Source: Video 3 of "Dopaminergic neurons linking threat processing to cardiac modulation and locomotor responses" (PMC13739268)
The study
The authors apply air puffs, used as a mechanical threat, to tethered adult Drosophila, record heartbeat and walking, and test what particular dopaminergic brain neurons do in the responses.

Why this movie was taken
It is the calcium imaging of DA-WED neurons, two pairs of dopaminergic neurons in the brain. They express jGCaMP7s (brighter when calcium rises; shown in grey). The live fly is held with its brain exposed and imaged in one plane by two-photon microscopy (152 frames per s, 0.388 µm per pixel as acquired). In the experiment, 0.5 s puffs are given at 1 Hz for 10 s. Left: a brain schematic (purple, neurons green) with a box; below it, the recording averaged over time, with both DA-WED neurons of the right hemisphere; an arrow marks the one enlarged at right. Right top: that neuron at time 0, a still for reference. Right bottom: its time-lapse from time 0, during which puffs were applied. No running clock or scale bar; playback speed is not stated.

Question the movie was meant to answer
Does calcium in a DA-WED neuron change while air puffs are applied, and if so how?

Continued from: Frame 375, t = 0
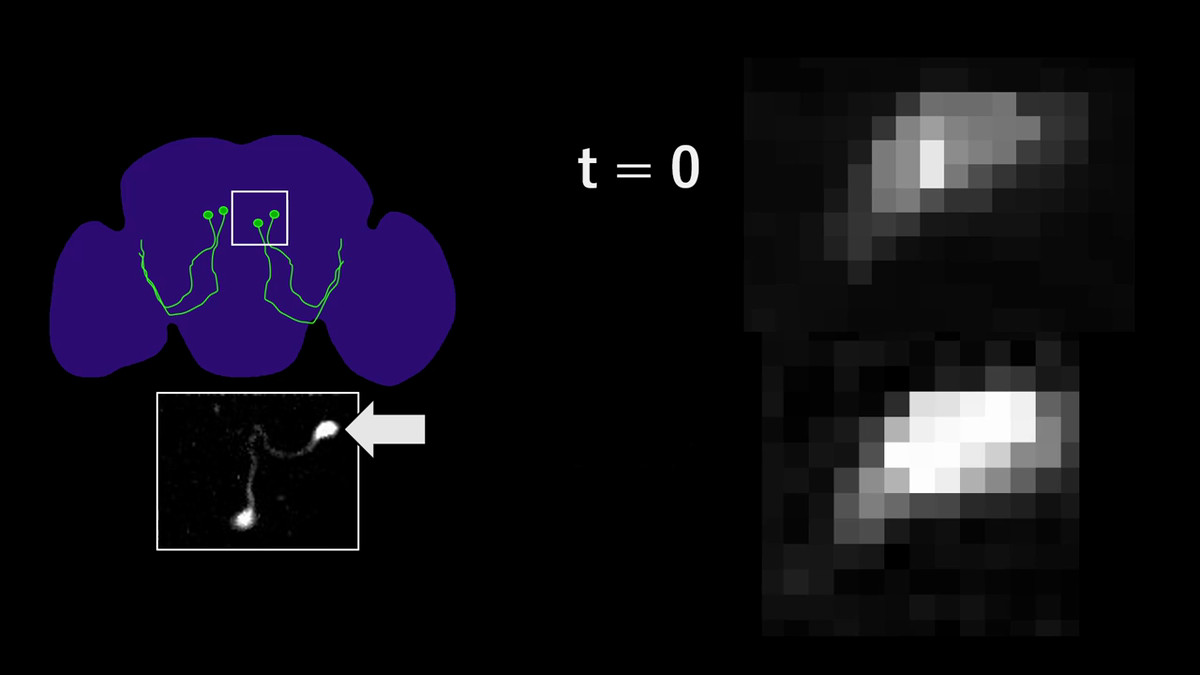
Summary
DA-WED neurons are dopaminergic cells whose somata connect by thin neurites to distant branches. Mechanosensory signals probably reach them through intermediate neurons, depolarize them and admit calcium, which jGCaMP7s reports.

No running clock is shown ("t = 0" labels the reference), so I give frame numbers. The neuron fluctuates around a moderate resting fluorescence until the puff marker appears at frame 17. About three frames later its signal climbs steeply, to about 1.9 times its pre-puff average by frame 22, and the neurite base brightens too. From then on calcium stays above rest but is not flat: it peaks near frames 31, 61, 90, 116, 150, 175, 206, 240 and 272 and is high again at the end, a rise about every 30 frames and ten in all. Peaks stay near twice the resting level, while the troughs between them rise from about 1.4 to 1.6-1.7 times rest.

The live panel is a held image from frame 299 to the end, and the marker disappears only in frame 375, so recovery is not shown.

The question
Yes: calcium in this DA-WED neuron rises during the puffs, with a sustained elevation and a pulse on top of it. The comparison of the marker-free frames with the puff frames shows the rise: almost every later frame is brighter than the brightest frame before the marker. Ten evenly spaced pulses match ten puffs at 1 Hz, with each rise filling about the first half of the cycle counted from marker onset. This match is inferred, because the marker stays on throughout and playback speed is not given.

Part of each pulse may be movement: the soma shifts slightly in the same rhythm. In-plane position explains only about a quarter of the brightness variation, and the pulses remain when it is allowed for, but movement in depth cannot be excluded. Saturation hides true peak size, and slow sensor decay (slower for jGCaMP7s than for jGCaMP7f in worms, PMC10542313) blurs timing. One cell in one fly, without a no-puff or movement control, cannot establish reliability, the sensory route or dopamine release.

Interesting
1. The cell seems to follow each puff and also to accumulate: peaks are constant while the floor between them rises, mostly over the first few pulses. Incomplete calcium clearance could let the neuron hold a memory of recent threat, or the sensor alone may do the summing. Confidence: high for the rhythm and the raised floor, moderate for puff-by-puff calcium entry, low for integration. Test: record voltage, or vary puff number and interval with a faster sensor and follow the decay.

2. The brain moves in two rhythms. Besides the shift in step with the puffs, the soma wobbles about every 9.5 to 10 frames, roughly three times per puff cycle, in both halves of the train. Heartbeat or another internal pulsation could do this, which matters if heartbeat itself changes with puffs; but the movie shows fewer frames than were acquired, so the true rate may be different. Confidence: high for the movement, low for its cause. Test: co-express a calcium-insensitive fluorophore, image volumes, and align displacement at full frame rate with heartbeat and leg movement.

3. The proximal neurite brightens with the soma and in the same rhythm, suggesting that the calcium rise is not confined to the cell body; it may accompany activity in the distant branches. Confidence: moderate, because the cell shifts toward the neurite side in the bright phase and refocusing can also reveal the neurite. Test: image the distal branches with calcium and dopamine sensors during puffs, before and after immobilizing the antennae.

